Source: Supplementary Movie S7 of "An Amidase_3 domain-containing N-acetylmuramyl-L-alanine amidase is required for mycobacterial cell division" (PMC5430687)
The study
The authors delete the gene for Ami1 (MSMEG_6281), an amidase predicted to cut peptidoglycan in the cell wall, from the rod-shaped bacterium Mycobacterium smegmatis, and study growth and division of the mutant by single-cell time-lapse microscopy.

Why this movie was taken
It follows the division protein FtsZ in the Δami1 mutant; a companion movie shows FtsZ in the wild type (mc2 155). FtsZ assembles into rings at division sites. Here it is tagged with a green fluorescent protein (FtsZ-rsEGFP, green). Cells appear dark on a red background; the red is probably the transmitted-light image shown in red, but the paper does not say so, and no FM4-64 stain is mentioned for this movie. Single panel. Cells grow in a microfluidic device in flowing Middlebrook 7H9 medium. The printed clock runs from 00:00 to 23:00 (hours:minutes) over 93 frames, so about 15 min per frame. Scale bar 5 µm.

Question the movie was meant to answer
In cells lacking Ami1, where and when does FtsZ signal appear, and how does it behave over time as the cells grow?

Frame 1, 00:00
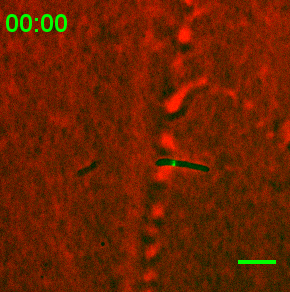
A *Mycobacterium smegmatis* rod grows by inserting new wall near its poles. It divides when FtsZ, a tubulin-like GTPase, polymerises under the membrane into a ring that recruits the machinery building the septum. In other work, septation first separates the two cytoplasms; the daughters stay joined by shared wall until hydrolases cut the peptidoglycan and the junction snaps open. Ami1 is a predicted amidase that would strip stem peptides from the glycan strands, so its loss could spare ring assembly yet block this last step. FtsZ-rsEGFP tests this by showing where rings form, how long they last and whether new ones appear before old junctions have parted.

The main Δami1 cell, about 7 µm long, has already committed to a division site: FtsZ is concentrated in one narrow band across the full width of the rod, as expected for a ring seen from the side, over a weak diffuse signal that is probably unassembled FtsZ plus background. The ring lies roughly a third of the way along, so division here would give unequal daughters; mycobacteria often divide off-centre, so this alone is not a mutant defect. No constriction is visible yet. A shorter, roughly 3 µm rod-shaped object nearby, possibly another cell, shows no FtsZ band.

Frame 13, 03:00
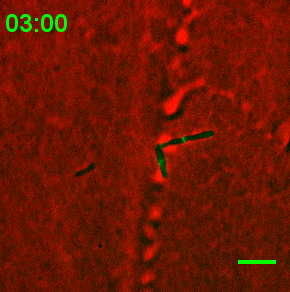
The first division has apparently passed from ring to septum to hinge, while FtsZ has moved on to the next round. The original ring stayed tight and bright, then vanished between 01:15 and 01:30, as expected when constriction ends. FtsZ sampled other sites before that: a second band stood about 1 µm from the ring at 00:15, was gone by 00:30, and a lasting band appeared about 2 µm away in the longer half by 01:00. That band strengthened as the first ring disassembled, and split briefly in two at 02:30. The shorter half held diffuse signal and by 03:00 has a weak band near its middle, probably an assembling ring.

From 01:45 to 02:00 the rod bends at the old site and reaches roughly a right angle, so the wall there has probably partly given way. In other work *M. smegmatis* daughters snap into a V and stay joined by a hinge (PMC4999543); flow may add to the bend. Each sister begins its own cycle before visible separation, but the wild-type FtsZ movie shows the same order, so this is not itself a mutant delay. Combined length rose from about 7 to 11 µm. The small nearby object neither grew nor gained FtsZ, so it is inactive or debris.

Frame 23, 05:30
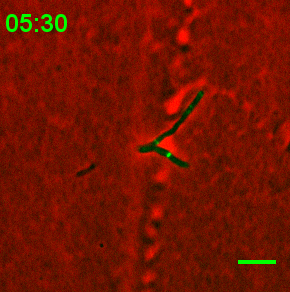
The chain is dividing again before its first two sisters have visibly come apart. In the longer sister, FtsZ occupied two neighbouring bands about 1.2 µm apart from 03:15 to 03:45. The outer one strengthened as the inner faded, perhaps by drawing FtsZ from the same pool; the wild-type movie also shows paired bands resolving to one, so this is probably normal site selection. The outer band compacted to a spot at 04:15 and was nearly gone by 04:45. A new band had already assembled on its inner side, toward the oldest junction, by 04:30, so the next round again began before the previous ring had gone. By 05:30 this rod kinks near the old site, repeating the earlier order of constriction, FtsZ loss and bending, so a septum has probably formed there and its wall is yielding. Faint FtsZ is also gathering in the outer prospective daughter.

The shorter sister lags: its weak band grew into a broad, bright ring by 04:15 and is a compact spot at 05:30, as expected of constriction.

The oldest junction has folded further, with a short stub beyond the meeting point. This may be elongating new poles lying side by side; a true branch cannot be excluded. Contact alone does not prove the walls remain joined.

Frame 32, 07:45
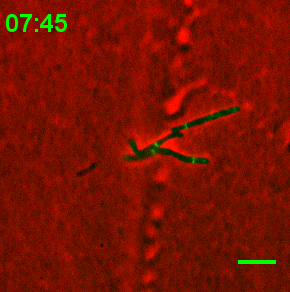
All four compartments made by the first two rounds of division are now starting a third, while both older junctions still hold their neighbours in contact. In the shorter sister, the compact FtsZ spot faded between 06:00 and 06:30, as expected when septation finishes. By 07:00 a fresh ring stood in its outer half, and FtsZ is now gathering in its inner half near the oldest junction.

The longer sister's inner daughter has kept one ring throughout. Its outer daughter is less settled: a mid-cell band at 06:30 weakened, two bands coexisted at 07:30, and the one nearer the junction now dominates, so ring placement may be competitive.

At that junction the wall has yielded further, and the two new ends lie offset, protruding past each other from about 07:00, roughly two hours after FtsZ left the site. At the oldest junction the stub has split into two lengthening arms. This favours paired new poles outgrowing a persistent lateral attachment, although the overlap still allows branching. The wild-type movie shows the same offset ends at a still-joined contact two to two and a half hours after ring loss, so this picture alone does not show delayed wall cleavage.

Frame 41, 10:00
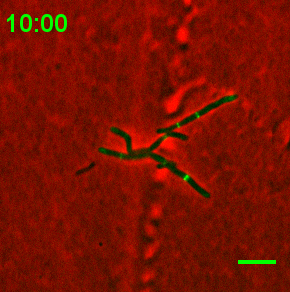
Both inner daughters have finished their third-round constrictions, and the oldest junction still holds them in contact. Their FtsZ condensed to compact spots by 09:00, dimmed almost together and was gone from those sites by 10:00, with the longer sister's rod now angled there, so septa have probably formed. Faint FtsZ has reappeared elsewhere in both, probably the start of a fourth round.

The shorter sister's own junction, which lost FtsZ by 06:30, bent by 09:00 and bears offset, protruding ends from about 09:15. That is two to three hours after ring loss, as at the longer sister's junction, so the outer wall opens well after septation. The wild-type movie shows a similar interval, so this step has not clearly slowed without Ami1. Repetition at separate division sites favours new poles outgrowing lateral attachments over random branching.

The outer daughters lag. The shorter sister's has a persistent, now brighter ring. In the longer sister's, a second, outer ring overtook the junction-side one by 08:30, yet both persist about 3 µm apart, so two sites can hold rings in one rod for hours without either constricting visibly.

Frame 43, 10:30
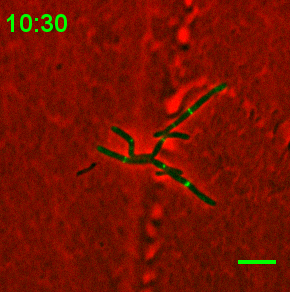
FtsZ is consolidating in both the lagging outer daughters and the inner compartments that have just finished dividing. In the longer sister's outer daughter, the junction-side band faded steadily and is barely visible by 10:30, while the outer ring persists and resolves into two edge spots, as expected of a ring seen from the side. The fading band never condensed to a single compact spot, so it probably disassembled without completing a septum; whether the site is abandoned cannot yet be told. The shorter sister's outer ring remains the brightest and looks more compact, possibly an early sign of constriction.

Both inner daughters now carry FtsZ on either side of their third-round sites. All four foci are small or faint, probably early fourth-round assembly by each new compartment. No contacts have parted; the longer sister's outer daughter swings as a whole but stays attached at its base, so that junction behaves as a flexible hinge.

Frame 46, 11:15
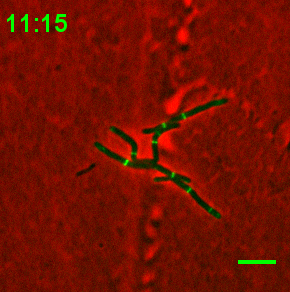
All four compartments made by the inner daughters' third-round divisions are now assembling division rings: the small foci of 10:30 have become bands spanning their rods, one already bright. Two bands stayed at their original foci. The other two arose roughly 1.5–2 µm away as the first focus faded, one nearer the oldest junction and one farther from it, so early FtsZ clusters probably sample sites before a stable ring forms.

In the longer sister's outer daughter, the junction-side ring has re-formed where it faded: it returned by 10:45 at the same 3 µm distance from the outer ring, was the brighter of the two at 11:00, and now rivals it. The site therefore stayed marked for division after its ring had almost disassembled, and neither site has completed division. What holds the position is not shown.

In the shorter sister's outer daughter, the ring compacted at 11:00 but again spans the rod more weakly, so constriction is unconfirmed. A faint new band near its far pole is too recent to call a ring.

The longer sister's outer daughter swung abruptly on its hinge, yet no contact parted, so rings keep accumulating within connected cells.

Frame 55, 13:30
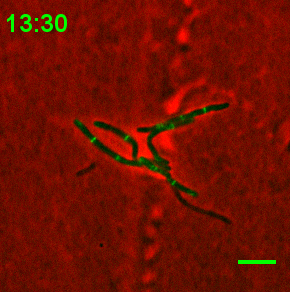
One cell has lysed: the shorter sister's outer daughter lost both FtsZ bands, near mid-rod and near its far pole, between 12:30 and 12:45. Its diffuse signal was unchanged at 13:00 but had fallen to background by 13:15, when the rod's contrast also dropped by about a third, leaving a thin, pale rod. Ring disassembly before leakage suggests energy or GTP collapse, then envelope failure. Bleaching is unlikely because the attached neighbour keeps its FtsZ, which also supports a sealed septum at their junction. The short arm pointing inward past that junction emptied in the same interval and remains only as a faint stub, so it belonged to the same compartment. That supports a new pole outgrowing a lateral attachment. Since the whole cell emptied, neither ring had probably closed a septum. The ghost still touches the chain, so contact does not require a living cell.

Elsewhere division continues. Among the inner compartments, one ring condensed and vanished by 12:30 and another by 13:00; the latter's cell already carries bands on both sides of that site. A third compartment lost its ring by 12:00 without clear condensation, then assembled another closer to its free pole, so site choice remains reversible. Ends near the oldest junction are increasingly offset, consistent with poles outgrowing persistent attachments.

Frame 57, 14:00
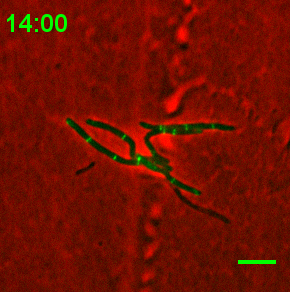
Rings keep maturing and new ones are assembling in the surviving cells, with no visible separation. Where several compartments crowd together near the centre of the chain, diffuse FtsZ gathered into a bright focus by 13:45 that became a streak across the contact zone by 14:00. A weaker band beside it blurred, probably giving up subunits to it. The streak may be one ring or two in overlapping rods. In the long arm opposite the ghost, the broad band nearer the chain sharpened into a compact spot, consistent with ring maturation or early constriction.

The longer sister's outer daughter pivoted again, and its short protruding end tilted the opposite way, like a lever. That end is therefore probably continuous with this rod, supporting a lateral attachment along a long overlap with its neighbour. Focused bands persist there in both overlapping rods; their brightness changes may reflect focus.

The ghost regained no FtsZ and remains in contact, while its living neighbour retains a weaker ring.

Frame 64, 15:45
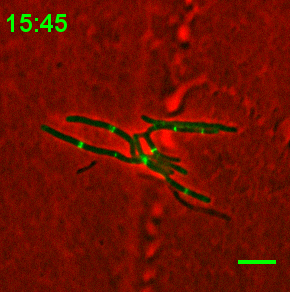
Another junction is now yielding while its cells stay in contact. The connecting rod leading to the longer sister's outer daughter sharpened from a curve into a kink by 14:15, and a short end protruded there by 15:00. Another end emerged from the crowded centre and lengthened alongside its neighbour, as expected if new poles outgrow lateral attachments.

FtsZ assembly remains dynamic. The central streak dispersed by 14:30, then a bright focus formed there again by 15:00, so it had not marked committed septation. Below the new kink, a faint band became a bright ring. Beside the ghost, the junction-side band faded and a new one took over about 2 µm farther out by 15:15, another apparent site switch.

The long arm opposite the ghost grew about 2.5 µm, some 2 µm of it between its brightening outer ring and free tip, consistent with polar growth. Its inner spot has shrunk but persists, possibly reflecting slow constriction. In the overlapping outer rods, the longer rod lost its clear bands without visible condensation, so completed division is unproven.

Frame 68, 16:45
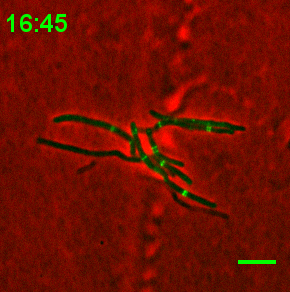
A second rod has apparently collapsed. The long arm opposite the ghost gained an extra FtsZ band near its free tip by 16:00, then lost all its FtsZ structures by 16:15. In the same 15 minutes its diffuse signal fell by more than half, the rod narrowed by almost a tenth and its tip drew back slightly, whereas the adjacent arm kept growing and kept its ring. Unlike the ghost, whose diffuse signal outlasted its rings, everything changed together here. Loss of turgor with loss of energy or GTP would fit. The rod keeps its full contrast and a dim signal, so lysis is unproven. The inner spot vanished with the outer rings, so it had probably not closed a septum, and the sharp bend there need not mean wall cleavage after division.

Surviving neighbours still assemble FtsZ, suggesting septa isolate them. The central focus resolved into distinct bands, and a new ring formed on the outer side of the recent kink. A protruding pole nearby lengthened by about 1.5 µm and acquired FtsZ, so it contains active cytoplasm. The ring beside the ghost brightened. No junction visibly parted.

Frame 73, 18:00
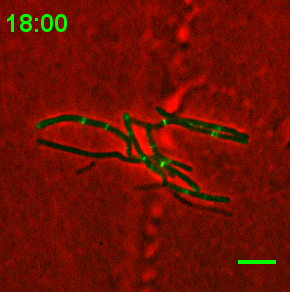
Living compartments keep elongating and building FtsZ structures, while both collapsed rods stay inactive. The arm beside the newly collapsed rod advanced its free pole about 2 µm, kept its old ring and added another roughly 3 µm farther out by 17:15. The collapsed rod neither grew nor regained FtsZ, supporting loss of viability, although its retained contrast leaves full lysis unproven.

At the crowded centre, one band compacted and brightened by 17:30, then dimmed, consistent with constriction; a neighbouring focus persists and sharpens. The overlapping outer rods again carry clear bands, including a lasting close pair.

Beside the ghost, the ring faded as a faint outer band appeared, so another site switch is possible. FtsZ also collects near several growing tips. Similar tip signal preceded both collapses, but cause is unknown.

A pale stub swings opposite this living rod. It is the ghost's inward arm, faint since the cell emptied and now easier to see, so the empty wall remains attached.

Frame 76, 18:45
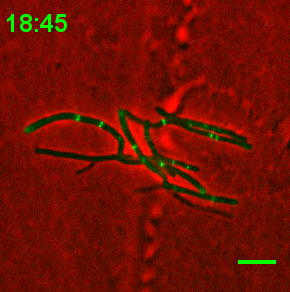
The living compartments are still extending at their poles and choosing new FtsZ sites while contact with their neighbours persists. In the arm beside the collapsed rod, the free tip moved about 1 µm farther from the outer ring, while the two rings kept the same spacing. This directly supports polar growth. The inner ring brightened and now resolves into two edge spots, but neither ring has visibly constricted.

Beside the ghost, the outer band strengthened by 18:45 as the inner one faded, supporting the site switch suspected at 18:00. In the rod with the protruding pole, a compact spot dimmed sharply between 18:15 and 18:30 as a sharp band arose about 1.5–2 µm nearer that pole. The old site keeps a weaker focus, so FtsZ is shared between two sites rather than moved wholesale; assembly beside an unfinished ring is equally possible. A short neighbouring arm gained two small FtsZ structures, and the central focus persists.

The thin link beside the protruding pole shifted with it, favouring physical attachment over chance overlap. The collapsed rod swung without measurable growth or new rings.

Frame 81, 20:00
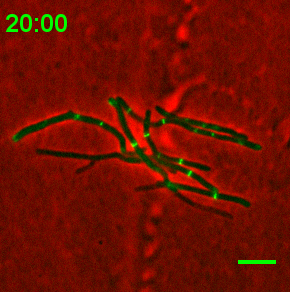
The living compartments are still growing and renewing FtsZ rings while their junctions yield without parting. The junction below the long, bent connecting rod has opened from a single sharp apex into two offset, protruding ends by 19:30. The nearby protruding pole lengthened about 1.5 µm, with a ring at its base from 19:00 on, as expected of poles outgrowing lateral attachments.

FtsZ keeps relocating. The central focus dispersed by 19:00, and a band built up about 4 µm farther out, probably a new site, although overlap obscures whether the rod is the same. The short arm's two foci gave way to one bright ring, while the overlapping outer rods' close pair weakened.

The arm beside the collapsed rod extended nearly 2 µm and came to a point about 1 µm outside its outer ring, with a small bulge on the convex side by 20:00, while FtsZ persisted nearby. No lasting ring had been seen at that point, so it does not follow the earlier order of FtsZ loss then bending. It may mark a weak wall or a misplaced growth site rather than a division. Beside the ghost, the brightened streak coincides with a neighbour's tip, so its source is ambiguous.

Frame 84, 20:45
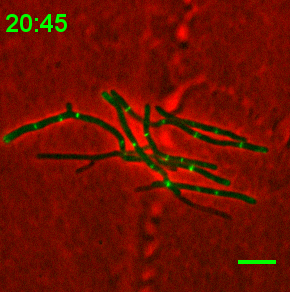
The arm beside the collapsed rod is growing a side projection exactly at its recent kink, from a slight bulge to a stub about 1 µm long. The stub is a single narrow bud on the convex wall, and the rod runs on unbroken to either side. The earlier junctions instead opened into two offset ends. With no ring recorded there beforehand, a true lateral branch from a misplaced growth pole is more likely than a pole outgrowing an old septum, though a septum formed without visible FtsZ cannot be excluded. In the mutant's DivIVA movies, DivIVA, which marks growing poles, gathers at the outside of a bend before such a stub emerges. New FtsZ bands lie outside the kink and the outer ring persists inside it, but rings on both sides do not show separate compartments. The inner ring disappeared by 20:45 after compacting to a spot, consistent with constriction but not proof of it. The free tip advanced about 1 µm.

Beside the ghost, the neighbour's tip moved away by 20:30 and a weaker band stayed in the living rod, so at least part of the 20:00 streak was its own. At that rod's base, FtsZ gathered into a bright focus while a living end emerged alongside the ghost, which still touches the chain. The short arm's bright ring shrank to a weak spot as a fresh band formed nearer the chain, and no junction visibly parted.

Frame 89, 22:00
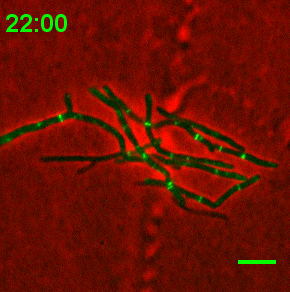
The living rod beside the ghost shows the clearest sequence from ring to hinge since the first division. Its outer ring weakened by 21:30 and was gone by 21:45, when the rod bent at that position to about 140°; by 22:00 the halves meet at about 120°. FtsZ bands stand on both sides, so both prospective daughters are probably already preparing another division. Folding within minutes of ring loss fits rapid yielding of the outer wall after septation, although flow or contact with the neighbour may add force.

One overlapping outer rod notched between its rings by 21:30, and two offset ends now protrude there, still in contact, with a fresh FtsZ band beside them. The side projection on the arm next to the collapsed rod lengthened by about 1.5 µm without an FtsZ band, growing from its tip as a branch with its own pole would. At the ghost's base, the living end also lengthened and the FtsZ focus resolved into two spots. Partial wall opening continues without visible parting.

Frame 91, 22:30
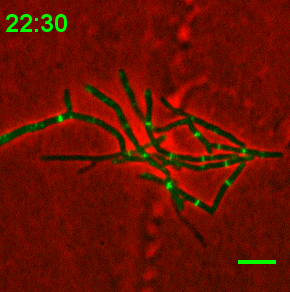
Junctions in the living chain keep loosening while FtsZ prepares further divisions. The rod beside the ghost has folded from about 120° to about a right angle, and the FtsZ bands on either side now stand out sharply, as expected of rings maturing in two prospective daughters.

In the overlapping outer rods, the curved connecting rod became a sharp peak where it meets its neighbour between 22:15 and 22:30. Beyond it, a broad FtsZ band shrank to a spot, consistent with constriction. The ring on the tip side of the side projection, in the arm next to the collapsed rod, condensed similarly. One central rod also bent, but several neighbours shifted together, so flow may have contributed; septation there is unproven.

An arm that crossed its neighbour swung free by 22:30 yet stayed in contact at its base, so that crossing was overlap rather than a join. The ghost pivoted too. No junction visibly parted.

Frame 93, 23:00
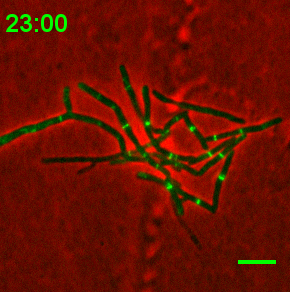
One living rod has now parted from the chain, the first clear separation in 23 hours. The longer of the overlapping outer rods still touched its neighbours at 22:45; by 23:00 it is clear of both the sharp peak and the outermost rod, without FtsZ bands. The remaining wall connection probably failed by slow cleavage or tearing, perhaps helped by flow, since nearby rods swung together. So wall separation is not abolished here.

Most other junctions still hold. One central rod lost its faint FtsZ band exactly where it bent sharply, which supports septation there. Beside the ghost, the hinge tightened from about 90° to just under 80°, and the ring in its outer half widened into two bright edge spots. The spot on the tip side of the side projection has faded.

FtsZ thus cycles repeatedly without Ami1 while cells stay in contact. Wild-type cells in the companion movies also stay in contact for hours after their new ends slide past each other, so lingering contact alone does not set the mutant apart. The side projection, grown where no ring was seen, has no counterpart in the wild-type FtsZ movie.

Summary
*M. smegmatis* elongates at its poles and divides with FtsZ rings. In other work, a septum first separates the cytoplasms, then the shared wall opens, often as a sudden V-shaped snap that leaves a hinge (PMC4999543). Here the Δami1 cell starts with one off-centre ring, which disappears between 01:15 and 01:30. A new band forms in the longer half before that ring is gone. The old site bends by 02:00, with the halves still touching. Daughters repeat this order through 10:00 and start further rounds while in contact. Their junctions fold and, two to three hours after ring loss in the second round, expose offset ends that lengthen, probably new poles outgrowing a lateral wall attachment. By 15:45 this has built a branched-looking chain. The wild-type FtsZ movie shows the same order, a similar delay of about two hours, and lasting contact, so none of these alone shows slowed wall cleavage. One rod loses FtsZ and empties between 12:30 and 13:15, and another collapses by 16:15; neighbours keep growing, which suggests sealed septa. From about 20:00 one arm grows a side branch where no ring had been. One rod has parted by 23:00, perhaps helped by flow, while most contacts remain.

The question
Without Ami1, FtsZ forms bands across the rod, often off-centre and sometimes several per rod. New bands arise in both prospective daughters before visible separation. Their fates differ: some compact, disappear and precede bending; some fade without clear septation as another site takes over; and at least one fades and re-forms at the same site (10:30 to 11:00). Rings persist from under two to several hours, and FtsZ also gathers at some growing tips. The movie answers this clearly for early cycles (00:00 to 03:00, and through 10:00), but only partly later, when rods overlap. Frames 20:00 and 23:00 show continued assembly. The first ring's onset predates the movie, septum closure is unlabelled, and one lineage against a few wild-type cells cannot establish rates.

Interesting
1. Ring instability. FtsZ bands traded brightness, shifted by 1.5 to 2 µm, or returned at the same site, notably from 06:30 to 11:15. Wild-type cells also form pairs of bands about 1 µm apart that resolve to one, so part of this is normal site selection. I am confident of the events, less that they are more frequent without Ami1. Test: count ring losses without septation in many cells of both strains, with chromosome and septum markers.

2. Side branch. A stub grew from the convex side of a bend, about 1 µm long by 20:45 and 3.5 µm by 23:00. It was single, the rod ran on past it, and no lasting ring had been seen there, so I favour a misplaced growth pole over an old septum. In the mutant's DivIVA movies, DivIVA gathers at such places before a stub emerges; other work reports branching in this mutant (PMC7064781). Test: DivIVA and FtsZ imaged together, fluorescent D-amino acids, photobleaching across the branch base, and *ami1* complementation.

3. Collapse. In the first rod, FtsZ bands vanished about half an hour before the diffuse signal leaked away, and a short arm on the far side of its junction emptied with it. In the second, rings, over half the diffuse signal and some width went within one 15-minute interval, so no order can be read. Energy or GTP failure could precede envelope failure, but this is a guess from two rods. Test: ATP and membrane-potential reporters with propidium iodide, comparing lysis rates with wild type and untagged cells.

